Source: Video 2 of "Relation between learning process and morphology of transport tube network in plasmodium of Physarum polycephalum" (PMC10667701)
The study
The authors place plasmodia of the slime mold Physarum polycephalum, a giant multinucleate single cell, at bridges with or without an aversive chemical on successive days, and ask how the cell's network of transport tubes (veins) relates to habituation.

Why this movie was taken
It is the quinine series; a separate movie shows quinine-free controls. Four panels, left to right, are Days 1, 2, 3 and 4. In each, the round bottom block is the start (oat-extract agar carrying plasmodium), the square is the bridge (18 x 18 mm agar with 0.5 mM quinine) and the round top block is the goal (oat-extract agar). Each day's start block is the plasmodium-covered goal block of the day before; bridge and goal are new. Grayscale transmitted yellow light, no fluorescent marker. Images every 5 min; the clock (upper left, minutes) is stage time, with 0 when plasmodium begins to cross the bridge. Scale bar 5 mm.

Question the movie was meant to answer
How does the plasmodium move over the quinine bridge on each day, in shape, area covered and timing, and do the days differ?

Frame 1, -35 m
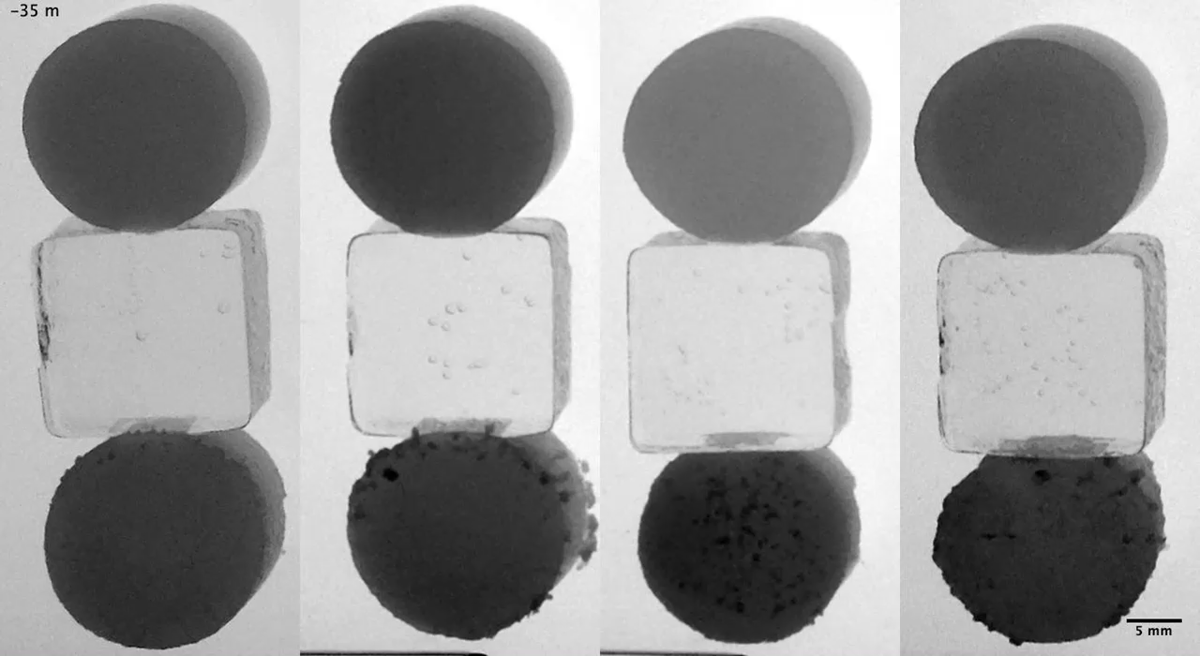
Each panel holds a single giant cell, a Physarum plasmodium with many nuclei in one shared cytoplasm. In this species generally, actomyosin in the gel-like outer cortex contracts in waves with a period of a minute or two, driving the fluid endoplasm back and forth. Cytoplasm delivered to the margin spreads as a thin sheet, while behind it strongly used flow paths are remodelled into transport tubes. Quinine is aversive and tends to slow or narrow the advance. The experiment asks whether a cell that has met quinine on earlier days crosses differently, as habituation would predict, with oat extract awaiting it on the far side.

For now the cells are still on their start blocks, before the crossing defined as time zero. Dark clumps stud these blocks, probably thick lobes of plasmodium. They are small and confined to the rim on Day 1, larger along the rim on Days 2 and 4, and scattered over the surface on Day 3, so the cells do not begin from identical distributions. The bridges carry no recognisable front or tubes, and the goals look uncolonised. The grey patch where each bridge meets its start block is probably overlapping agar, though a thin film of cell there cannot be excluded.

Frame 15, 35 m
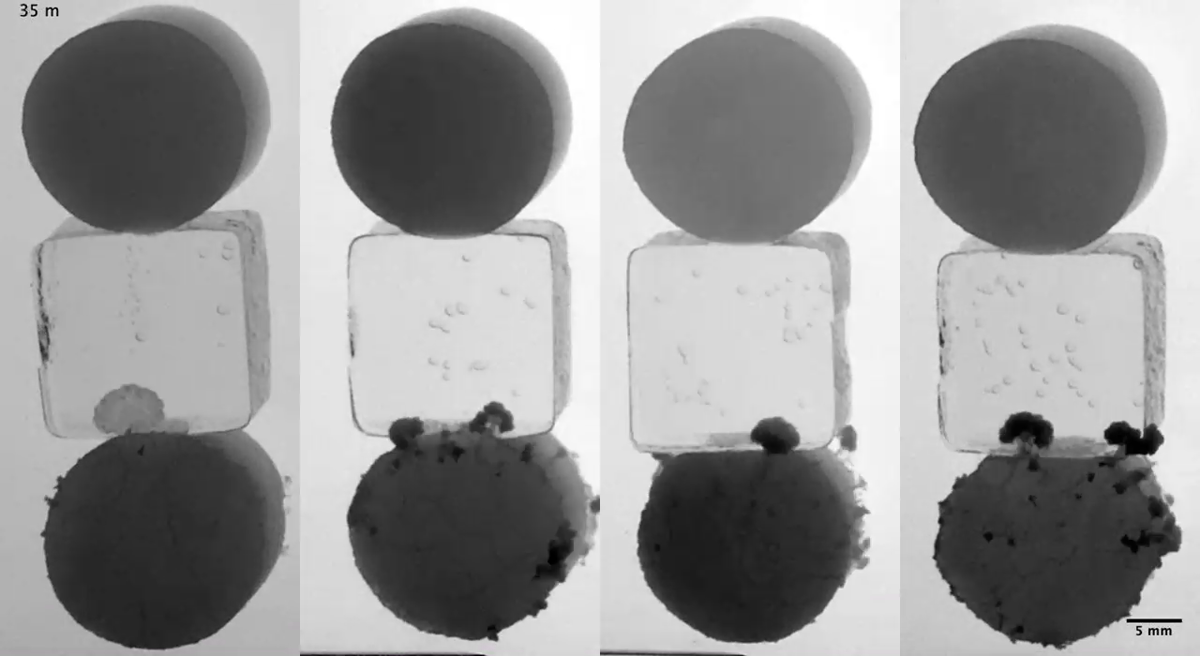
Each cell has now committed cytoplasm to the quinine bridge, but in differently shaped advances. On Day 1 a small bud has spread into one pale, scalloped fan, about 6 mm wide and 4 mm long. The later cells push out darker, compact, knobbly lobes: two on Day 2, one on Day 3, and two on Day 4, one at the bridge's corner. The Day 1 cell therefore appears to spread a thin sheet, while the others probably pile cytoplasm into thicker lobes, although exposure differs between panels.

Cytoplasm is also being redistributed on the start blocks. Day 3's surface clumps disappear while lobes build at the rim, as expected if contraction-driven streaming is feeding the margin. Faint tubes already cross the start blocks of Days 1 and 4, Day 1's running toward the entry point, but none is visible on a bridge and no front has reached mid-bridge. Different starting distributions could explain these shapes, so they are not yet evidence of habituation. The grey patches stayed fixed, favouring overlapping agar.

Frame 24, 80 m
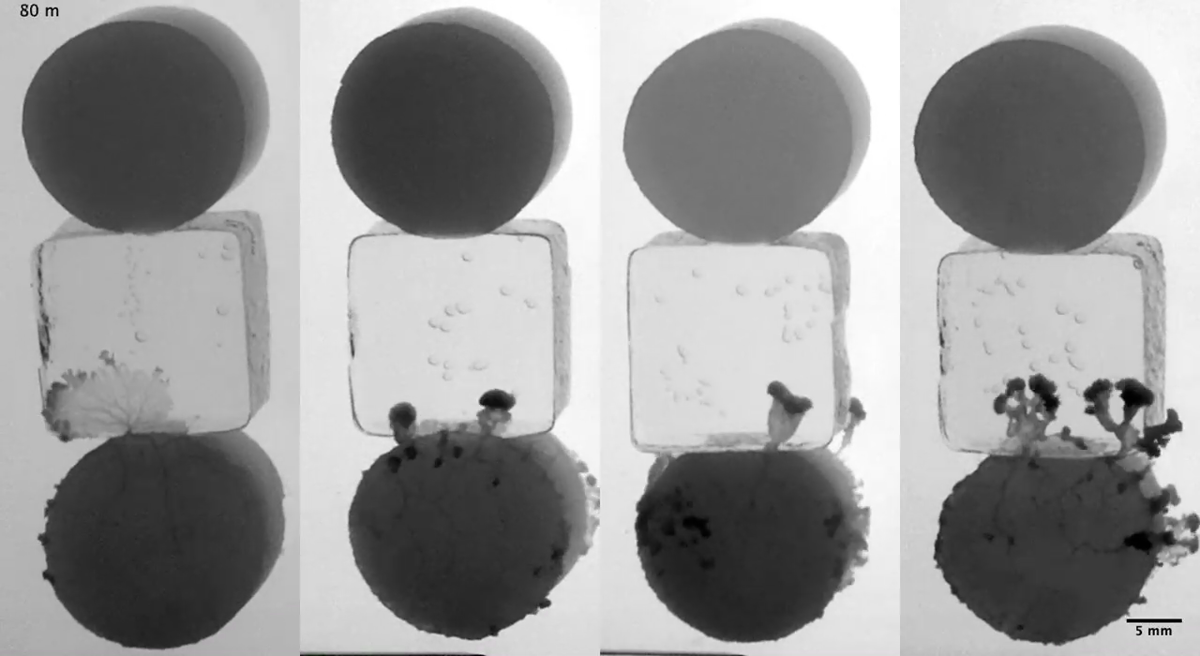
The four cells now advance in distinct ways. Day 1's sheet has spread to about 11 by 7 mm and reached one side of the bridge. It begins organising behind its front: branching veins converge on the entry point and line up with tubes on the start block, while the smooth margin breaks into small lobes late in the interval. Streaming is probably being concentrated into channels feeding fewer growing tips.

On later days, dark heads move forward on paler stalks, suggesting cytoplasm accumulates at the tips as the trailing region thins. Day 2's two heads gain only about 1 mm; Day 3's single head gains about 3 mm. Day 4's lobes first thin, then split repeatedly into branches that also gain about 3 mm, as tubes become clearer on its start block.

Day 3's clumps have reappeared far from the bridge, so their earlier disappearance was not one-way delivery to the front. Speed does not rise steadily with day, so habituation remains unproven.

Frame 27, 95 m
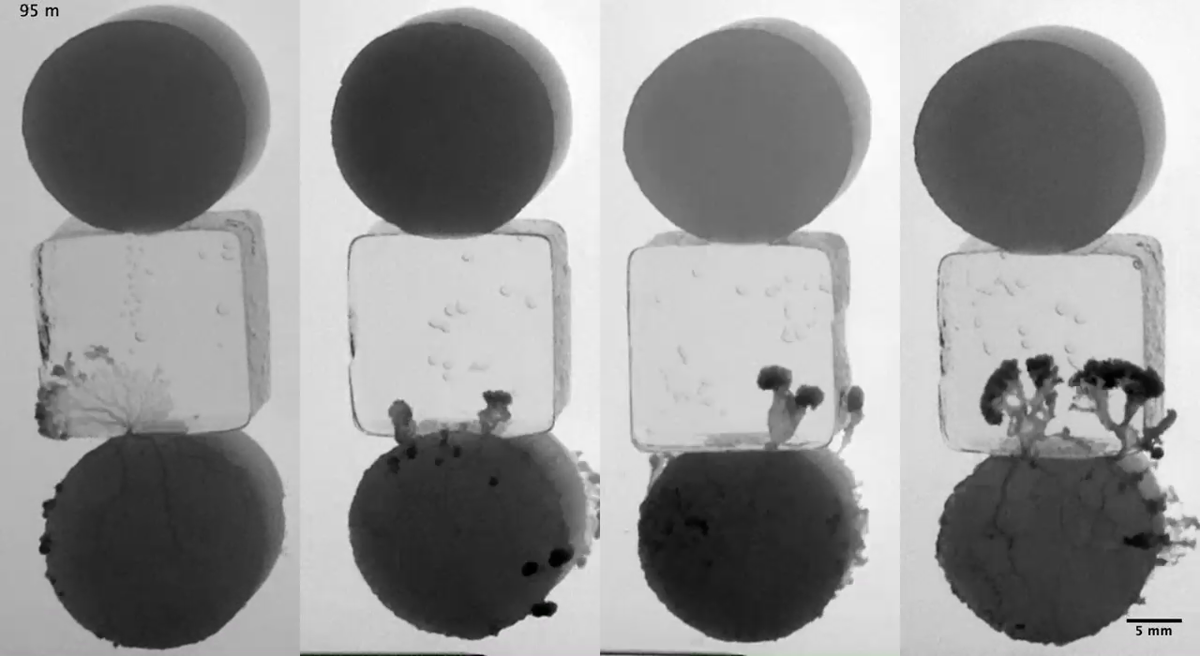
Cytoplasm now appears to be reallocated among competing parts of each cell. Day 4 advances fastest, with both fronts gaining about 1.5-2 mm. The neighbouring heads in one cluster widen and merge into a continuous thick front, closing a loop between their stalks, so the branching seen earlier is followed by fusion. One start-block tube feeding the other cluster becomes clearer, while the lobe at the bridge corner thins and a tube toward the side lobes fades, suggesting that flow is shifting toward the bridge.

Day 3's head divides in two and its leading tip gains about 1.5 mm as the distant clumps fade again. Day 2's heads instead stall and pale while lobes on the far rim enlarge, probably drawing cytoplasm away from the quinine. Day 1's sheet thins between clearer veins, gathering material at the bridge edge and in small tips that barely advance.

Day 4 now leads, but Day 2 lags behind Day 1's reach, and growing lobes elsewhere may contribute to its delay.

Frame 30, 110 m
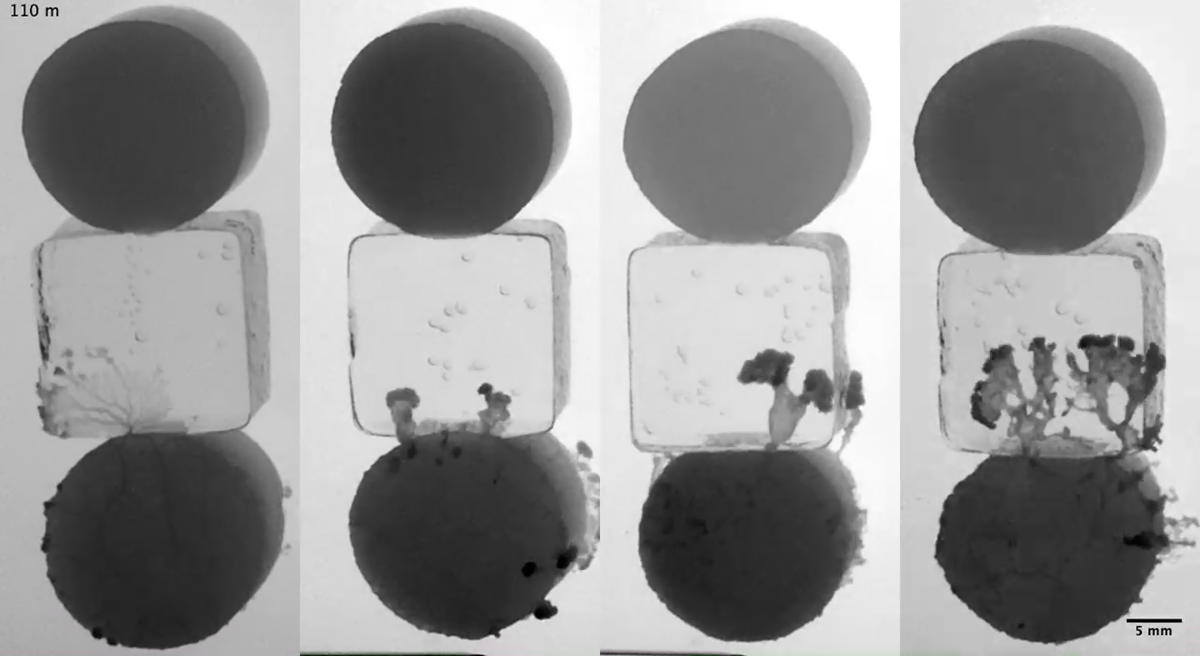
Fronts on Days 2-4 are moving forward while Day 1's stays put. Day 4's two fronts gain about 1.5-2 mm. Their thick heads first pale into a broad, perforated sheet, then dark material reappears in narrow rims at the leading edges, probably as stored cytoplasm spreads and fresh endoplasm gathers at the tips. The start-block tube that had become clearer fades while the fronts keep advancing, so its contrast probably follows changing filling and does not by itself show a lasting route.

Day 3's leading head broadens sideways and gains about 1.5 mm above a pale stalk, while another lobe climbs beside the bridge. Day 2's heads darken and resume, gaining about 1 mm or less, so their stall was a pause rather than abandonment of the quinine.

Day 1's edge mass thins without forward gain while a lobe swells on the start block's far rim, perhaps reflecting withdrawal. Day 4 still leads, but differing starting conditions leave habituation unproven.

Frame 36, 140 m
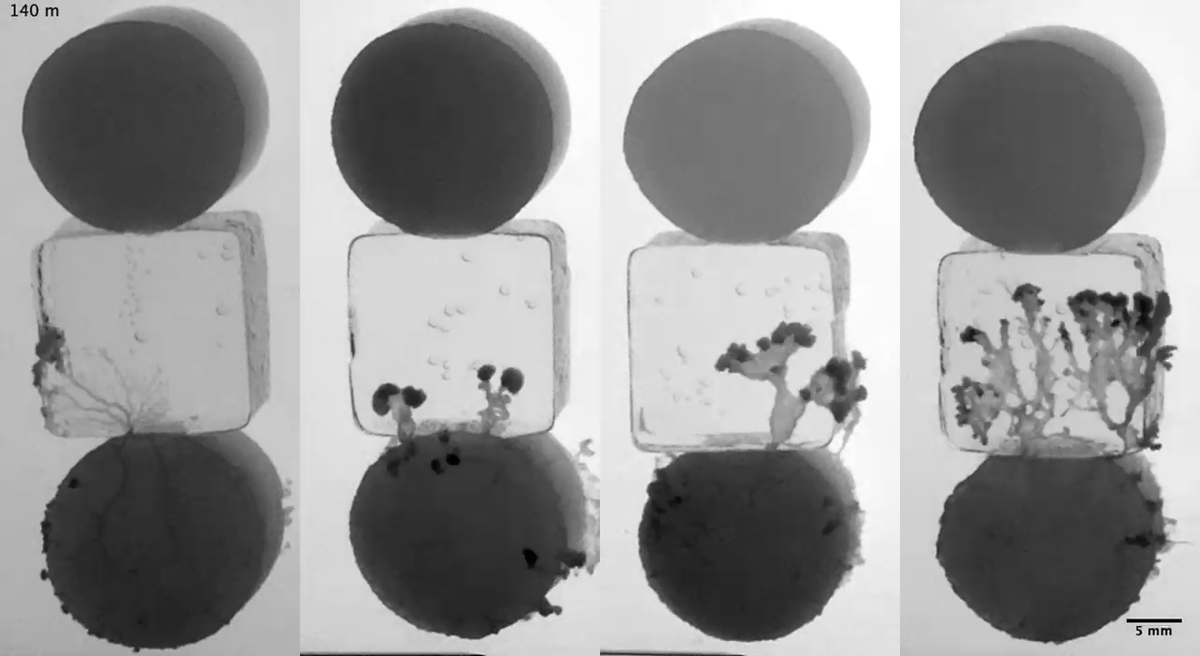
Day 4's cell is now nearest the food, and it advances in two ways. Its right-hand front stays broad and thick, gaining about 4 mm. The left-hand cluster instead thins and narrows to a few tips, one of which gains about 5 mm and comes within about 3 mm of the goal, while its lower side lobe pales and stays behind. This suggests competition among tips for streaming cytoplasm. The pale trunks behind still form an open mesh and have not condensed into one tube.

Day 1's cell resumes: its sheet retracts to fine veins, start-block tubes sharpen, and a dark mass forms and climbs along the bridge edge as the far-rim lobe disappears. Veins now converge on that mass, so my suggestion of withdrawal looks wrong; reallocation to one route fits better.

Day 3's head branches and gains about 2.5 mm, even as start-block clumps reappear. Day 2's heads mainly swell and split, the right one gaining about 1.5 mm, while lobes build near the bridge entrance. The ranking still does not follow day order.

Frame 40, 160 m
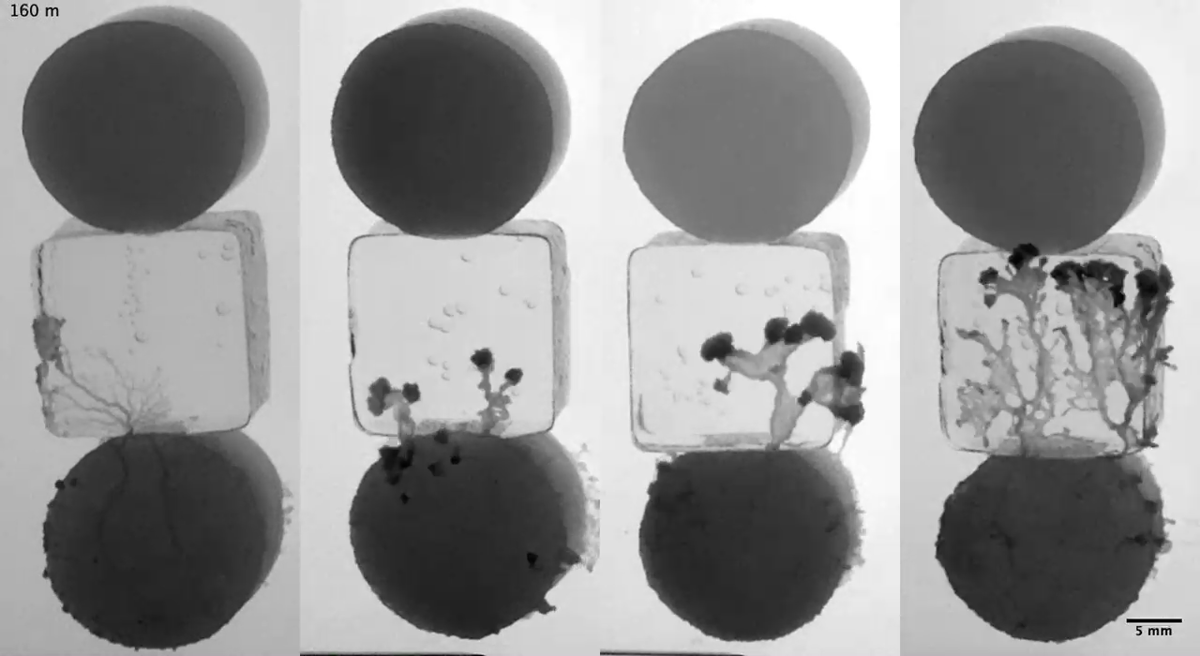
Day 4's cell is the first to reach the food: one tip of its left-hand cluster gains 3.5-4 mm and touches, or just overlaps, the goal's near rim. Its thick head first spreads and pales, then splits into two dark heads, one at the goal and one turning sideways. Meanwhile the abandoned side lobes fade to thin remnants, probably drained as cytoplasm streams into the leading tips. The right-hand front also gains 2-3 mm, so contact comes before any condensation into a single tube; the mesh behind stays open.

The other cells redistribute more than they advance. Day 3's head divides into three lobes that spread sideways on thick pale arms, gaining only about 1 mm forward as the start-block clumps fade again. Day 2's right-hand tip gains about 1.5 mm, but its heads shrink while lobes remain massed near the bridge entrance. Day 1's edge mass pales and creeps about 1 mm, although its start-block tubes grow clearer, suggesting a sustained supply route.

Day 4 finishes first, which fits habituation but does not establish it, given the unequal starts.

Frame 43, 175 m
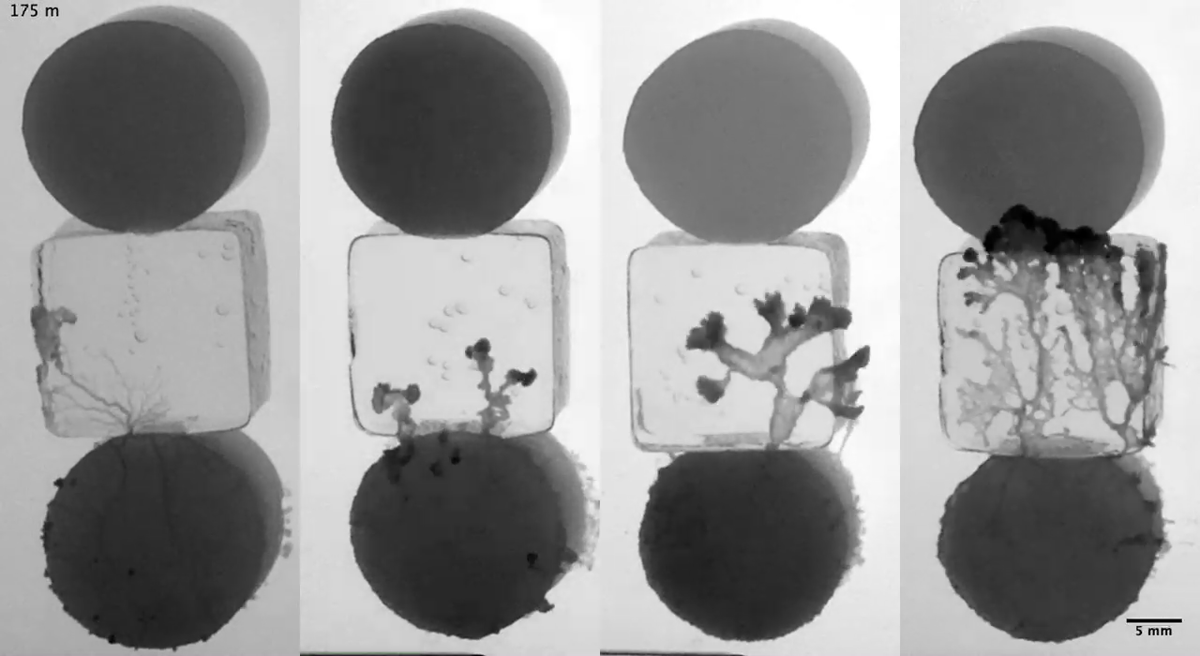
Day 4's cell is now colonising the food, and its two separate fronts have become one. The contact head first thickens on the goal. A sideways tongue then meets the right-hand cluster, and by the end an almost continuous dark front about 13 mm wide lies along the goal's near side, reaching roughly 4 mm onto it. Probably, food contact softens the local cortex so endoplasm keeps arriving, as attractants do in Physarum generally, although leaving quinine could also speed spreading. The abandoned side lobes pale further, but the mesh has not condensed.

Day 3's compact heads spread into paler fans, then notch into finger-like lobes, gaining about 2 mm; its off-bridge lobe thins with little gain. Day 2's entrance lobes shrink while its tips move less than 1 mm forward, one mainly sideways.

Day 1's edge mass buds inward as fine veins fade and those feeding it persist, suggesting pruning. Its start-block tubes also dim, weakening my reading of their contrast as sustained supply.

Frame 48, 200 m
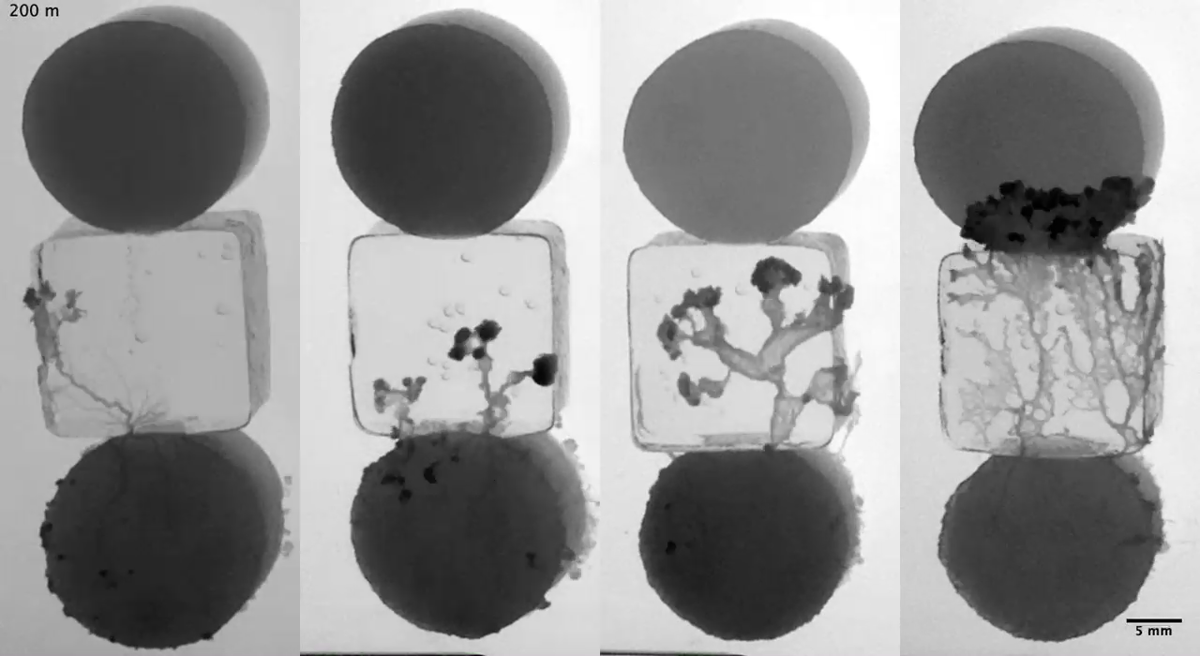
Day 4's cell is emptying the bridge into the food. Its front on the goal now spans about 17 mm and reaches about 6.5 mm onto it, while the lobes left near the bridge's top corner pale and the mesh thins without closing into one tube. The centre gains only about 2 mm and the right shoulder more, so my suggestion that food contact softens the cortex has no support from forward speed.

Day 1's cell prunes clearly: fine veins retract until one main vein feeds the edge mass, which splits into two heads and climbs about 2 mm. This strengthens the pruning reading.

Day 3's left head frays into thin buds, then refills, while its middle head thickens and gains about 3 mm, to within about 1-1.5 mm of the goal. Day 2's upper head gains about 2 mm and divides into a cluster, but its other head swells sideways to the bridge edge, and start-block lobes fade, then return. Much of its supply probably still goes to unproductive sites.

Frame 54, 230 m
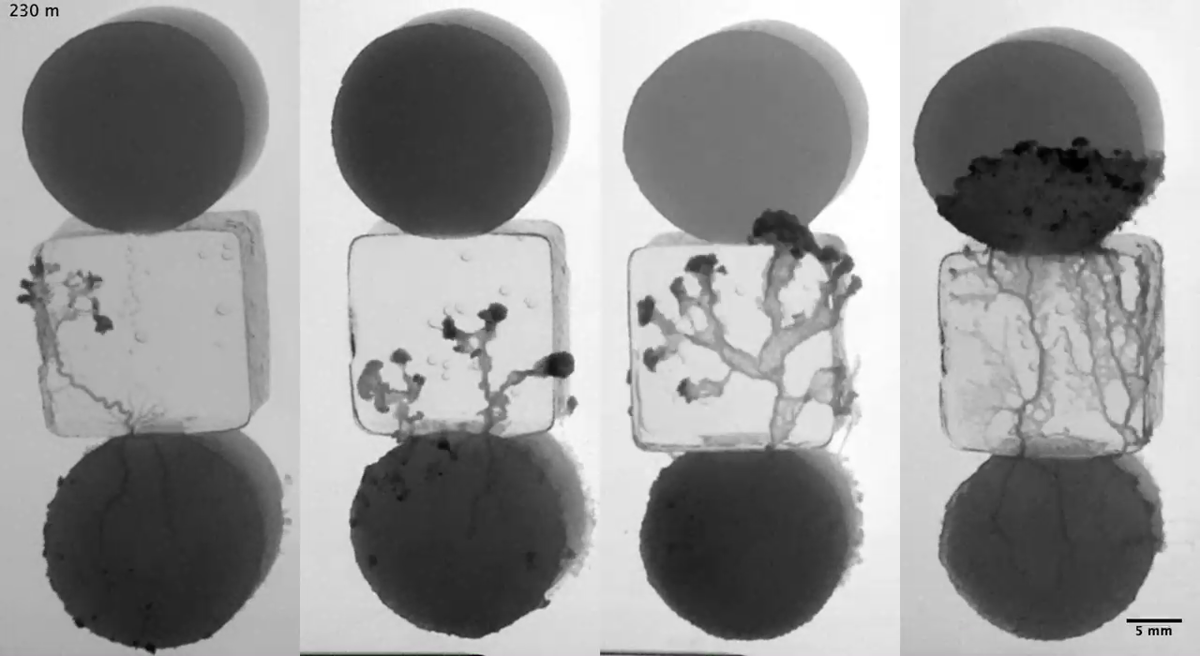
Day 3's cell is the second to reach food, at about 220 minutes against roughly 160 on Day 4. Its middle head narrows and pales, then refills at the tip, touches the goal and spreads along the rim until it meets the right-hand head, repeating Day 4's fusion. Its left tips still gain 2-3 mm, so food contact has not yet drained the competing branches.

Day 4's cell spreads over about 21 mm and reaches about 10 mm onto the goal, gaining roughly 4 mm. Behind it, fine veins fade while one trunk sharpens in line with start-block tubes: the mesh is beginning to condense after colonisation, probably as sustained flow reinforces that route. Parallel tubes persist.

Day 1's main vein thickens and start-block tubes sharpen as its edge mass climbs about 2.5 mm, though one bud turns inward. Day 2's upper head gains only about 1.5 mm while its left cluster gains about 2.5 mm. Day 2 still trails Day 1, so progress does not follow day order.

